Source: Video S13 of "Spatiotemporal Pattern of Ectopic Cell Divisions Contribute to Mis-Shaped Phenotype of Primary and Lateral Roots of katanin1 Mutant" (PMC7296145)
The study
The authors use long-term light-sheet fluorescence microscopy of living, growing seedlings to follow cell divisions in primary roots and where lateral roots form. They compare wild type (Col-0) with mutants in KATANIN1, the catalytic subunit of a microtubule-severing complex.

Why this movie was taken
It is the wild-type example, paired with a similar movie of the ktn1-2 mutant. It follows one representative cell dividing longitudinally (new wall parallel to the root axis) in the central cylinder of the primary root, in the region of the first lateral root primordium. The plant stably expresses 35S::GFP:TUA6, a tubulin fusion that labels microtubules (green), including those of dividing cells. Single panel; 25 frames, printed clock 0 to 120 min, consistent with the stated 5 min imaging interval. Scale bar 10 µm. The frames carry no labels for cells or tissues.

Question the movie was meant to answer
How does the microtubule signal of one dividing cell change in shape, extent and position over time in a wild-type root?

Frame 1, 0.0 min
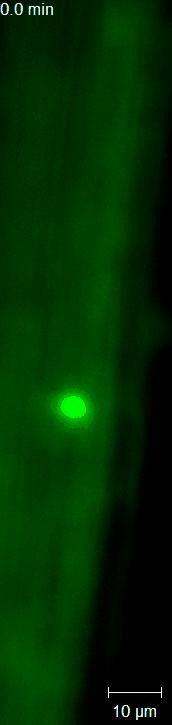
The cell at the centre of this movie has gathered tubulin into one compact mitotic or early cytokinetic array, toward the outer edge of the central cylinder of a wild-type root (about 7 µm inside that edge in this view). GFP:TUA6 is incorporated into microtubules, so dense arrays shine, while the surrounding elongated cells give only a faint, blurred glow running along the root axis.

In plant cells generally, a spindle separates the chromosomes. A phragmoplast, two facing sets of microtubules, then guides vesicles that build the cell plate. It starts between the daughter nuclei and expands outward, with microtubules assembling at its leading edge and disassembling behind, until the plate meets the parent wall. Katanin severs microtubules and helps shape these arrays, and phragmoplasts expand more slowly in ktn1-2 leaf-stalk epidermis (PMC5443160), so this cell gives a wild-type course for comparison. Because its division is longitudinal, the plate must travel along the root axis, which in an elongated cell can be a long way.

The array is now only about 5–6 µm across, roughly round and slightly wider across the root than along it, with no central gap visible. That fits a spindle lying across the root or a newly formed phragmoplast; the saturated signal hides the internal structure that would distinguish them. No outward expansion is evident yet.

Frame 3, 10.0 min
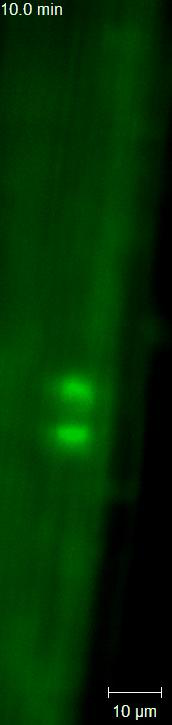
The cell is now in cytokinesis: its phragmoplast is expanding along the root axis and has cleared its middle. By 5 min the compact array has become a barrel about 8 µm along the axis, and by 10 min it has split into two bands with centres about 8 µm apart, their outer edges spanning roughly 12 µm. Each band stays about 6 µm wide across the root, so the array is lengthening in the plane of the future longitudinal wall.

The two bands are probably opposite edges of one ring-shaped phragmoplast seen side-on, where microtubules assemble while older ones disassemble over the young cell plate, which is unlabelled here. Alone, the pair could resemble spindle halves separating along the root, but that would predict a transverse wall, contrary to the stated division plane. The speed of this change makes a late spindle or newly formed phragmoplast likely at 0 min. Peak tubulin signal falls as the array spreads, and the two edges look fairly evenly matched.

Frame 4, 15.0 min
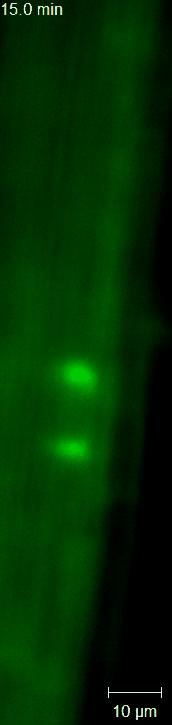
The phragmoplast keeps expanding along the root axis, and its two edges advance at similar rates. Their centres move from about 8 to about 14 µm apart in 5 min, so each travels nearly 3 µm, or a little over 0.5 µm per minute, with no sign of stalling. Both bands remain bright and about 6 µm across, while tubulin signal between them falls close to that of the surrounding tissue. The array is therefore probably being rebuilt as it moves: microtubules assemble at the outer rim and are lost on the inner side, where the unlabelled cell plate should be maturing.

Continued separation without the bands shrinking favours phragmoplast edges over spindle halves, whose chromosome fibres normally shorten in anaphase. The line joining the bands leans slightly, much as the root itself does, so expansion is following the organ's axis. The shootward or rootward direction is not marked. One band now looks rounder and slightly oblique, perhaps a local difference in array shape or focus.

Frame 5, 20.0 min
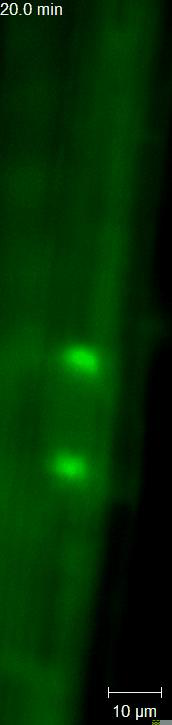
The phragmoplast continues to grow along the root axis and has sped up a little, with neither edge slowing as it might on reaching an end wall. Its edges move from about 14 to 20 µm apart; one gains about 3 µm in 5 min and the other about 3.5 µm, a mean near 0.65 µm per minute. These similar rates suggest that microtubule assembly and loss are about equally balanced at both edges.

The bands keep or slightly raise their brightness, and stay about 5–6 µm wide across the root. Phragmoplast microtubules normally lie roughly perpendicular to the plate, so this width probably reflects the two facing sets together, kept at a similar length as the edges travel. Tubulin signal between them sinks further toward background, consistent with continued clearance behind the edges.

The band that looked oblique at 15 min remains tilted, and its partner now tilts slightly the same way. Persistence makes a momentary focus effect less likely; the edges may be angled locally, perhaps following the cell's shape or a slightly curved plate.

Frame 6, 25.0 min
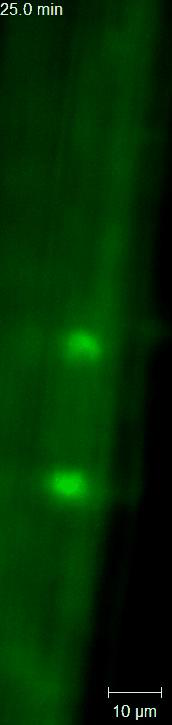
The phragmoplast keeps lengthening the division plane at an undiminished pace, while its two edges begin to differ in form. Their centres move from about 20 to 26–27 µm apart, a little over 0.6 µm per minute per edge. One edge covers about 2.9 µm and the other about 3.3 µm; the same edge also gained less in the previous 5 min, so a slight lag may be real, although changing band shape could contribute.

The slower edge has dimmed and become an arch, bulging in the direction of travel and hollow toward the cleared middle. Its microtubules are probably being lost first near the young plate on the inner side, while the flanks, which would point back toward the unlabelled daughter nuclei, persist longer; a change in focus could also dim it. The other edge stays bright and compact. The tilt noted at 20 min has weakened at both edges to roughly what the lean of the division plane itself would give, or less.

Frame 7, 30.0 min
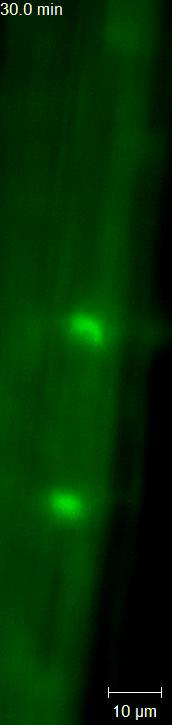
The phragmoplast is still expanding at both ends, and slightly faster: its edges move from about 26–27 to 33–34 µm apart, a mean gain of roughly 3.5 µm each, or 0.7 µm per minute. The arched edge again advances a little less than its partner (about 3.2 against 3.7 µm), yet both have sped up, so neither appears to have met an end wall.

The arched edge has brightened again, which makes its earlier dimming more likely a passing change in focus or microtubule density than the start of disassembly. It remains hollow toward the cleared middle, but its flank nearer the root surface now trails farther back.

Both edges again slant the same way. Because the line joining them leans with the root, microtubules perpendicular to the plate should slant slightly in this direction. The slant of the arched edge is much steeper than that, so uneven flanks, local cell shape or a slightly rotated array probably contribute there, while its partner's slant is close to what the lean alone predicts.

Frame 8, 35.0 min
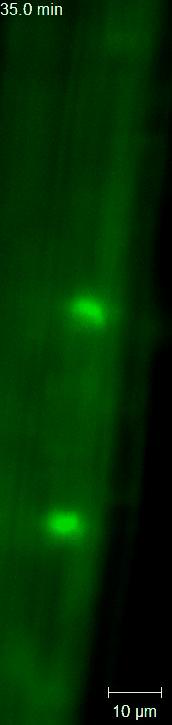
The phragmoplast keeps up its faster pace at both ends, so the dividing cell must be more than 40 µm long and neither edge seems to have reached an end wall. The edges move from about 33 to 40 µm apart, each gaining roughly 3.5 µm, or 0.7 µm per minute. Tubulin signal between them stays near background, so microtubule loss on the inner side is still keeping up with assembly in front.

The two edges now differ in form but not in speed. The edge that was compact has brightened and lies squarely across the root, about 6 µm wide, either because its microtubules are denser or because it has moved into better focus. The arched edge still slants, with its flank nearer the root surface trailing. Since only one edge keeps the slant, rotation of the whole array, suggested at 30 min, now looks less likely than a local cause, such as uneven flanks or the cell's shape at that end.

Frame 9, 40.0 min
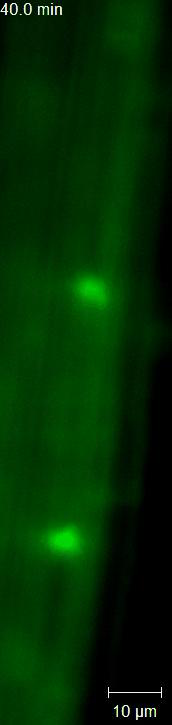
The phragmoplast is still extending the division plane at both ends with no sign of slowing. Its edges move from about 40 to 47 µm apart, again close to 0.7 µm per minute each. The dividing cell must therefore be longer than about 47 µm, and its plate, if it follows these edges as expected, has a long way to grow. Both edges remain bright, so microtubule assembly still keeps pace with loss behind them.

The edge that lay squarely across the root is now less even, with its flank nearer the root surface reaching back slightly toward the cleared middle. The arched edge already trails on that flank, so the two now lean in roughly mirror-image directions. Rotation of the array would tilt both the same way, so this further weakens that idea. Perhaps the microtubule set facing the root surface lags its partner or is cleared more slowly, but the new asymmetry is small and could reflect focus.

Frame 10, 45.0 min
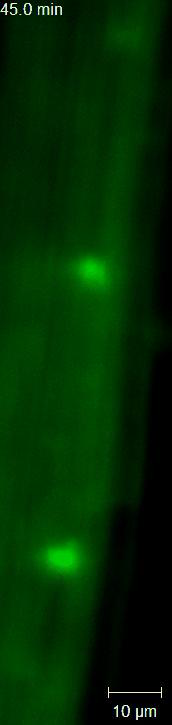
The phragmoplast is still extending the division plane at both ends, at about the same pace. Its edges move from about 47 to 54 µm apart, each gaining about 3.5 µm (roughly 0.7 µm per minute), so neither appears to have reached an end wall.

Both edges keep nearly the same size and brightness although they now lie more than 50 µm apart. At this length, the "ring" in my earlier notes may no longer be continuous. In a long, narrow cell, the plate probably meets the side walls early, leaving two separate fronts that travel to opposite ends, as is known from the elongated cells of vascular cambium, where the ring breaks up once the plate fuses and lies near both cell ends (PMC13539979). That would explain why tubulin is not visibly diluted as the plane lengthens, but this view does not resolve the cell's depth.

At each edge, the flank nearer the root surface still trails toward the cleared middle. Persistence of this mirror-image asymmetry makes a momentary focus effect less likely and supports delayed advance or clearance on that side.

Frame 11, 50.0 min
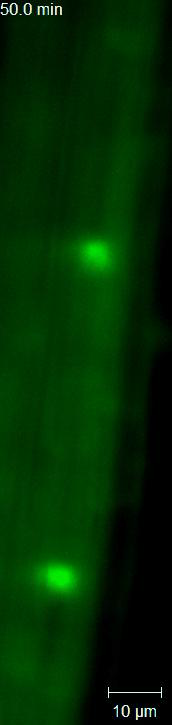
The phragmoplast continues to extend the division plane in both directions without slowing. Its edges move from about 54 to 61 µm apart, the formerly compact edge gaining about 3.7 µm and the arched one about 3.4 µm, a mean near 0.7 µm per minute. Neither edge shows signs of having reached an end wall, and tubulin signal between them remains near background, so assembly in front and loss behind still appear balanced.

Both edges have brightened by about a fifth, while the tissue around them has not. Edges 61 µm apart could brighten together if the whole cell shifted slightly in focus or more tubulin became available to both, so this need not mean a local change at either.

The formerly compact edge has lost its trailing flank near the root surface and again lies about perpendicular to the line of travel. The arched edge still trails slightly there, so the mirror-image asymmetry that I read as delayed clearance on that side has not lasted.

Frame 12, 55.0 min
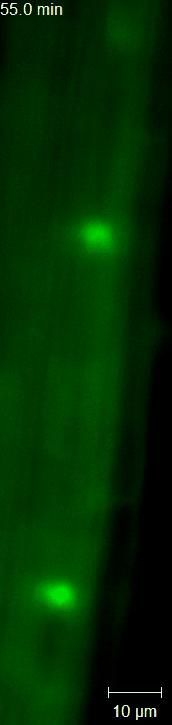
The phragmoplast keeps extending the division plane at both ends, and its two fronts remain closely matched. They move from about 61 to 68 µm apart, each gaining roughly 3.4 µm, or just under 0.7 µm per minute. The dividing cell must be longer than about 68 µm, and neither front is slowing as it might at an end wall.

The formerly compact front is moving into a narrow tubulin-poor strip that has lain in its path since at least 35 min and is now shorter, because the front has covered its near part. It may be a vacuole, which would exclude cytoplasm and microtubules, but neither the tonoplast nor the cell's walls are labelled, so it could also belong to a neighbouring cell. This front keeps its brightest microtubules on the flank nearer the root surface while the opposite flank looks weaker, a small difference that focus could explain.

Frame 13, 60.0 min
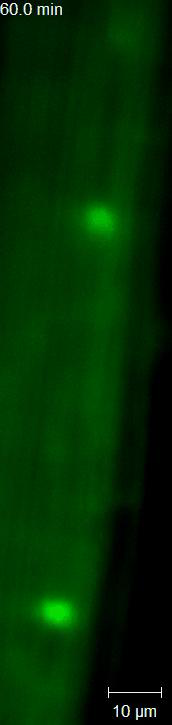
The phragmoplast is still carrying the division plane toward both ends of the cell at a matched, steady pace. Its fronts move from about 68 to 74–75 µm apart, each gaining a little over 3 µm (about 0.65 µm per minute), so neither behaves as if it has met an end wall. The dividing cell must therefore be longer than about 75 µm.

The arched front is now dimmer and rounder, yet advances almost as far as its partner. It may hold fewer microtubules or be slightly out of focus; without slowing, dimming alone is weak evidence of disassembly. The formerly compact front stays bright, and the weakness of its inner flank has gone, so that was probably brief.

The tubulin-poor strip ahead of this front has shortened further as the front advanced, leaving only a faint remnant. If it was a vacuole, the phragmoplast, and perhaps cytoplasm with it, is replacing it, but a shift in focus would look similar.

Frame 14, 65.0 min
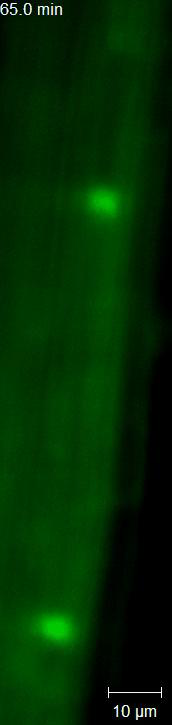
The phragmoplast is still extending the division plane toward both ends of the cell, with no slowing. Its fronts move from about 74 to 80–81 µm apart, each gaining roughly 3 µm (about 0.6–0.7 µm per minute). Neither seems to have met an end wall, so the dividing cell must be more than 80 µm long.

The formerly compact front has dimmed to about its partner's level without slowing. Both fronts can therefore vary in tubulin signal while advancing steadily, whether through microtubule density or focus, so brightness is a poor guide to their progress.

Both fronts slant slightly the same way, the flank nearer the root surface trailing at the arched front and leading at the other. This is about the slant expected if each lies perpendicular to the leaning division plane, so it needs no rotation or local remodelling.

A faint tubulin-poor remnant still lies ahead of the formerly compact front; a vacuole remains only one possibility.

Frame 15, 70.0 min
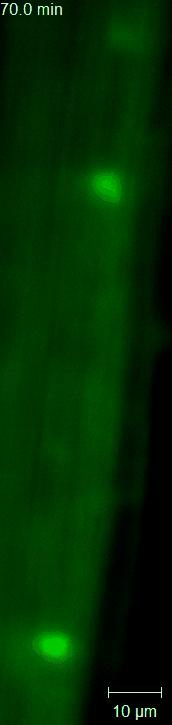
The phragmoplast is still carrying the division plane toward both ends of the cell without slowing. Its fronts move from about 81 to 87 µm apart, the arched one gaining about 3.1 µm and the formerly compact one about 3.4 µm, so neither seems to have met an end wall. The dividing cell must be longer than about 87 µm.

The formerly compact front holds its brightness and lies nearly squarely across the root. The arched front keeps its trailing flank near the root surface, a little more than the lean of the division plane explains, and looks less intense inside. The tubulin-poor strip is no longer distinct where the formerly compact front now lies, so the array, and perhaps cytoplasm with it, has moved into that space.

About 28 µm ahead of the arched front, roughly in line with its path, a faint tubulin-rich patch has become clearer. It could be cytoplasm in this cell or part of a neighbour; without labelled walls, this view cannot decide.

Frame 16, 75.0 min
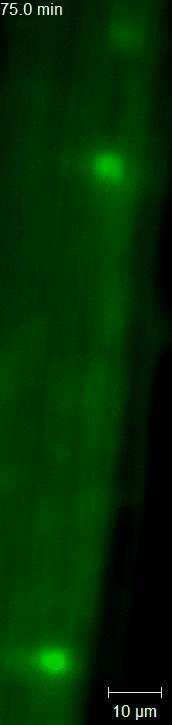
The phragmoplast is still lengthening the division plane toward both ends of the cell at an undiminished pace. Its fronts move from about 87 to 93–94 µm apart, the arched one gaining nearly 4 µm and its partner about 3 µm. This reverses the small imbalance at 70 min, as expected from root drift or changing band shape rather than one front meeting an end wall. The dividing cell must be longer than about 93 µm.

Tubulin signal now fills the interior of the arched front more evenly, so its weaker centre at 70 min was probably not the start of lasting clearance. The other front has a slightly narrower bright core across the root, perhaps through modest microtubule loss at its flanks or a shift in focus; its continued advance argues against disassembly.

The faint tubulin-rich patch has stayed in place while the arched front closes to about 25 µm from it. Whether it lies within this cell remains unclear.

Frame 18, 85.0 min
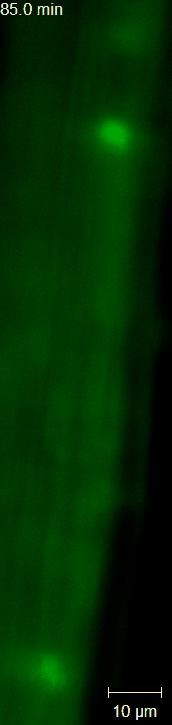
The two ends of the division plane have now diverged: the arched front keeps extending it, while its partner has probably reached, or is close to, the end of the cell. The arched front gains about 3.4 µm by 80 min and 3 µm more by 85 min, staying compact and bright. The other front slows to about 2 µm in the first 5 min, then makes almost no further progress. Only after slowing does it lose much of its tubulin signal, becoming ragged and narrower across the root.

Stalling before dimming fits a phragmoplast edge meeting the parent wall and then disassembling, as is known from other plant cells. A focus shift could dim it but would not readily explain the slowing; still, with the wall unlabelled, a pause remains possible. The separation rises from about 94 to 101–102 µm, now mostly through one front. Continued advance at the other end suggests that the fronts finish independently, each when it meets its local boundary. The arched front is now about 19 µm from the faint tubulin-rich patch.

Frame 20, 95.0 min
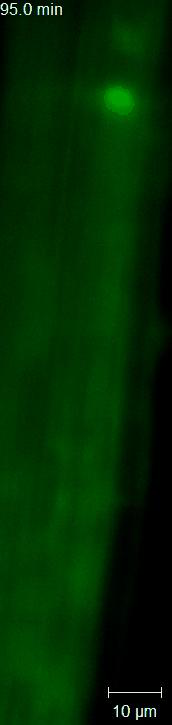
The dividing cell has dismantled the phragmoplast front that stalled, while the opposite, arched front carries on alone. At 90 min the stalled front is only a dim remnant, lying about 4–5 µm back toward the middle of the cell, and by 95 min it is indistinguishable from background. The faint tissue signal elsewhere barely shifts, so root drift cannot explain this step back. Probably the leading microtubules disassembled first and some trailing ones lasted a few minutes longer. This strengthens completion at the end wall over the pause I left open at 85 min, although a focus shift could contribute and attachment of the plate is not visible.

The arched front still advances about 3.3 µm per 5 min, so loss of its partner neither stops nor clearly speeds it. It is a filled oval about 5–6 µm across, without its hollow side. Its tubulin signal is the same as at 85 min, so the tubulin released by its partner did not visibly enlarge or brighten it. It is now about 12 µm from the stationary tubulin-rich patch, and the path traced by both fronts spans roughly 108 µm.

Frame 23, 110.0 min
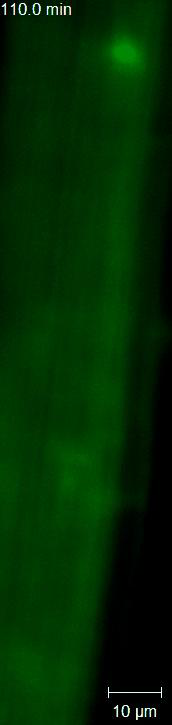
The remaining phragmoplast front keeps extending the division plane but may be nearing its end of the cell. The front advances about 3.2 µm by 100 min, 3 µm by 105 min and 2.6 µm by 110 min, so it is slowing only slightly. It has lost about a fifth of its tubulin signal since 95 min without becoming smaller, consistent with assembly no longer fully replacing microtubules lost behind it. Its partner stalled before fading, whereas this front is still moving; a focus shift could explain the dimming, so completion is not yet shown.

The front now lies about 3 µm short of where the tubulin-rich patch was, and the patch is no longer distinct from it. If that patch was cytoplasm at this cell's end, the front has nearly reached it, but a neighbouring cell overlapping in view remains possible. The two fronts have now traced about 117 µm. Faint tubulin patches near the middle of this path change place between frames, so they do not yet show a stable new array in the daughters.

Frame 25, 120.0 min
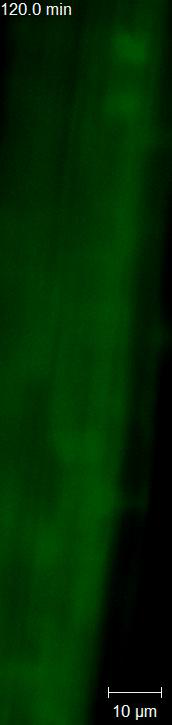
The dividing cell has probably completed its longitudinal wall: the last phragmoplast front has stopped, and the cell has dismantled most of it. Between 110 and 115 min the front advances only about 1 µm, against 2.6–3.5 µm per interval before, while flattening across the root and losing a little more signal. By 120 min it has barely moved on and is a dim trace. Its steepest loss thus follows the stall, as at the other end, although this front had already been fading while it moved. Both fronts probably met end walls, about 30 min apart, although those walls remain unlabelled.

The two fronts travelled roughly 50 and 69 µm from the starting array at similar speeds, so the delay probably reflects a division begun off-centre, not slower assembly.

The dim trace lies where the front stopped, 2–3 µm short of where the earlier tubulin-rich patch was centred, so it is more likely residual phragmoplast, though it is no brighter than that patch. A second faint patch, about 10 µm back, was absent at 115 min, so it may be newly assembled microtubules or cytoplasm entering focus. No clear new array marks the daughters yet.

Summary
A dividing plant cell builds its new wall with a phragmoplast, whose microtubules guide vesicles to the cell plate. The array expands as microtubules assemble at its leading edge and disassemble behind. Here, GFP:TUA6 showed a compact array 5–6 µm across at 0 min, probably a late spindle or young phragmoplast, toward the outer edge of the central cylinder. By 10 min it had cleared its middle and separated into two fronts moving in opposite directions along the root axis. Each advanced about 0.55 µm per minute at first, then mostly 0.6–0.7, keeping a width of 5–6 µm while signal between them stayed near background. One front stalled at 80–85 min, after roughly 50 µm, and was gone by 95 min. The other, which had dimmed gradually since about 50 min, continued alone, slowed slightly, stopped by 115 min after about 69 µm, and was only a dim trace at 120 min. Both probably met end walls, completing a longitudinal wall nearly 120 µm long, although neither plate nor walls are labelled.

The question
The tubulin signal changes from one compact spot (0 min) to two bands (10 min) that separate to about 33 µm at 30 min, 61 µm at 50 min and 94 µm at 75 min. Their shape varies between compact, arched and slanted, but their size changes little until the end; the slant is largely what the lean of the division plane predicts, except at the arched front around 30–35 min. One disappears between 85 and 95 min; the other is nearly gone at 120 min, leaving a faint trace where it stopped. The movie answers clearly for position and extent, and partly for shape, because blur, and saturation at 0 min, hide internal structure and depth. It shows one cell, so it cannot establish typical wild-type behaviour or katanin's role. In the paired ktn1-2 movie the main cell's fronts advance at about 0.5 µm per minute, in the direction of the slower expansion reported for ktn1-2 epidermis (PMC5443160), but that is one cell against one.

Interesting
1. The fronts finish about 30 min apart, and losing one neither stops nor clearly speeds or brightens the other. They may be locally controlled, with the delay due to an off-centre start. The main cell of the ktn1-2 movie also loses one front about 30 min before the other. I am confident of the timing, moderately of the explanation. Test: add plasma membrane and nuclear markers, and ablate one front.

2. Front speed stays nearly steady over tens of micrometres, even as one front loses about 30% of its signal between 50 and 80 min. Local turnover, rather than the amount of tubulin, may set the pace. Confidence is moderate: the tissue around that front is also dimmer, and both fronts sometimes brighten together, so focus or light loss may contribute. Test: measure turnover by photobleaching and plus-end growth with EB1 in wild type and ktn1-2, in cells of different lengths.

3. The first front stalls before losing most of its signal and leaves a remnant 4–5 µm behind its leading position; the second fades while moving, but most steeply after it stops. Each stops close to a faintly tubulin-rich zone visible beforehand, which may be cytoplasm at the cell's ends or a neighbour. Wall contact may trigger disassembly, with trailing microtubules persisting briefly. Confidence is moderate to low, given 5-min sampling. Test: image faster with plate and plasma membrane markers to time attachment against tubulin loss.

